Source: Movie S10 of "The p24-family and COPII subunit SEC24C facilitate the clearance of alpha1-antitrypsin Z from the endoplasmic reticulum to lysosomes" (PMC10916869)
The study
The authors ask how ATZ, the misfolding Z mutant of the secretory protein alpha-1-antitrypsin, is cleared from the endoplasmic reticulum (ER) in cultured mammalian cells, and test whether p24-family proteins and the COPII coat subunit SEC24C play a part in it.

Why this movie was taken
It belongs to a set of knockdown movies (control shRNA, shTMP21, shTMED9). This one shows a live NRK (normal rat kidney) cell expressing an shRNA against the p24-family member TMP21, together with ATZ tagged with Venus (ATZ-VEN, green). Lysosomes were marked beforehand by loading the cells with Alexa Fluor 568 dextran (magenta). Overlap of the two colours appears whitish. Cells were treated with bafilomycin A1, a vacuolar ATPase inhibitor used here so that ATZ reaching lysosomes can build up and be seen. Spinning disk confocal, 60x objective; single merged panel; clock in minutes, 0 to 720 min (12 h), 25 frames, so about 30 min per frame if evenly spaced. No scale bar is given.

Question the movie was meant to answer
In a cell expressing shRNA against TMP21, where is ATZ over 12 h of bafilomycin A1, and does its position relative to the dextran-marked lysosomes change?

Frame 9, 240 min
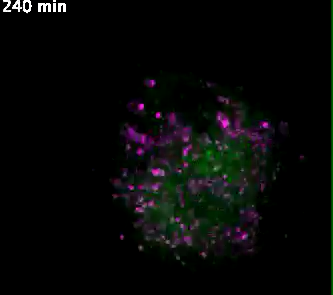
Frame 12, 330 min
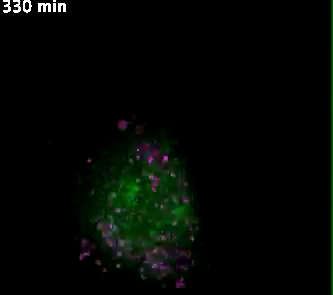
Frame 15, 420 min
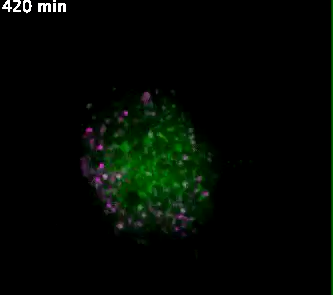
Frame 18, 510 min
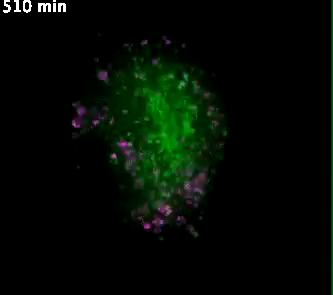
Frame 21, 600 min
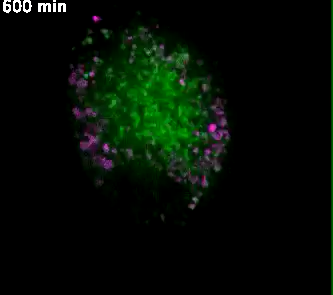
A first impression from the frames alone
Lysosomal ATZ stops rising while the ATZ pool outside keeps growing. Seen: overlap at dextran bodies begins around 240 min, is widespread by 420 min, and then looks about constant. Over 420-600 min the ATZ outside lysosomes keeps brightening. Known: bafilomycin should preserve ATZ that reaches lysosomes, so continued delivery should make them progressively richer in ATZ. Inference: delivery may be limited by something other than ATZ supply, such as receptor or carrier capacity, fusion that bafilomycin itself blocks over hours, or ATZ maturing into a form that is not picked up. A one-time wave of delivery would look the same. The control cell ends with more ATZ in its lysosomes, so an early plateau could be how TMP21 depletion shows itself, but one cell cannot establish this.

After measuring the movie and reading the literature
Lysosomes stop getting richer in misfolded protein
In the one cell filmed with less TMP21, lysosomes gain misfolded antitrypsin for about seven hours and then hold steady in brightness, but the summed lysosomal signal still rises almost as fast as the rest of the cell's, so the movie does not show that delivery stopped.

The test that would settle this, volumetric lysosomal and total ATZ over time in many cells, cannot be run on one compressed plane of one cell, and the nearest substitute came out against a stop in delivery.

In this shTMP21 cell (1 of 1 filmed), the misfolded protein ATZ does reach lysosomes. ATZ in dextran-marked bodies, above local background, climbs clearly from 150-180 min, goes from 4-8 display units to 31 at 420 min, and then stays between 24 and 33 until 720 min. The slope falls from +4.4 to -0.6 per hour, the latter not distinguishable from zero. This per-body plateau is real in the pixels: it survives a second threshold, raw intensity, and splitting inner from peripheral bodies, exceeds shifted masks, and compression neither makes nor hides it.

The second half of the claim is weaker. ATZ density outside lysosomes rises about 20% from 420 to 600 min and then also levels off; right beside the lysosomes it hardly grows at 7-10 h. Total growth after 480 min comes mostly with a jump in imaged cell area, from 18 to about 26 thousand pixels, probably respreading or a changed optical plane. Summed lysosomal ATZ does not stop: it rises 53% while the rest rises 72%, so its share stays near 6%, falling slightly. A flat amount per lysosome therefore does not show that delivery ceased.

The full pattern appears in 0 of 4 other movies. The control-shRNA cell keeps rising through 12 h and its lysosomal share grows from 0.20 to 0.24; this supports some knockdown difference and weakens a general bafilomycin fusion block, which is known for autophagosomes. In the shTMED9 cell contrast stays low for 9-10 h. A cell with no knockdown (S1) also stops rising at about 7 h, with little ATZ left outside, so levelling off is not unique to knockdown. Each is one cell.

The nearest known result is the source paper's end point: 6% of ATZ in lysosomes with shTMP21 against 37% in control, with knockdown described as partial in a related line. Weak delivery in an incompletely depleted cell is the ordinary reading. Only the time course in one cell is left as new, and two relevant papers could not be opened. A true capacity ceiling stays possible at about 12-15%; cause and mechanism are untested.

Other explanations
1. True cap on delivery from reduced p24/COPII carriers (about 15%). For: per-body level flat at 7-10 h while outside density rises about 20% and the core more; control share rises instead. Against: summed lysosomal ATZ still grows; green next to the lysosomes hardly grows at 7-10 h; outside density flattens after about 600 min; 1 cell; the shTMED9 cell does not show rise-then-plateau.
2. Measurement only: focal plane, cell respreading, background subtraction, compression (about 20%). For: area and dextran brightness change abruptly. Against: plateau survives two thresholds, raw intensity, inner versus outer bodies; compression simulations neither make nor hide it. Focal-plane effect cannot be excluded.
3. Bafilomycin blocks fusion over hours (about 10%). For: PMC4428688 shows BafA1 blocks autophagosome-lysosome fusion, apparently through SERCA; the S1 cell also stops rising. Against: S9 and S2 keep rising; the ATZ route is described as not needing autophagosomes (PMC11169228).
4. One-time wave, or ATZ maturing into a form not picked up (about 5%): not testable here. Venus brightening as lysosomal pH rises may add to the early rise (established pH sensitivity, untested).

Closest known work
Nearest: PMC10916869 (source, opened): same cells, drug and readout, reduced lysosomal ATZ with TMP21 knockdown, end point only. What is left as new is a per-lysosome time course in one cell: rise to about 7 h, then level.
PMC12578312 (opened by keyword): ATZ accumulates in LAMP1 endolysosomes in BafA1, delivery fails without STX17 or VAPA/B; fixed cells, no plateau in passages read.
PMC11169228 (opened by keyword): ATZ polymers reach endolysosomes by a SNARE-driven route without autophagosomes; BafA1 12 h; no per-lysosome time course seen.
PMC4428688 (opened by keyword): BafA1 blocks autophagosome-lysosome fusion, phenocopied by SERCA depletion; Drosophila, not ATZ.
PMC12052135 (opened by keyword): TMED9 in misfolded GPI-anchored protein export; different cargo and route.
PMC11864615 (opened by keyword): Halo-GFP reporter for time-resolved delivery; no plateau in passages read.
PMC8486381 (abstract opening only): SEC24C or RTN3 loss leaves enlarged Akita puncta in the ER.
PMC6120659 and PMC9265146 (ATZ vesicular delivery; time-resolved reporter) could not be opened, so published ATZ kinetics there are not excluded.

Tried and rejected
Compression bleed of magenta into green: rejected as main cause by JPEG and H.264 simulations, though JPEG at low quality reached 13 units. Chance overlap: rejected by shifted masks. Clipping: rejected in decoded frames. Central haze: inner and peripheral bodies plateau alike. General bafilomycin ceiling at 7 h: weakened, S9 and S2 keep rising. Contrast relative to dextran fell from 0.83 to 0.70 between 7-8 and 10.5-12 h, so that ratio does not suggest continued enrichment. Green puncta without dextran rose from about 27 to 38 per frame; if some are lysosomes lacking dextran, lysosomal ATZ is undercounted; untested. Units are not comparable across movies, so only shapes over time were compared. Bright neighbours spoil S9's outside pool around frame 20.

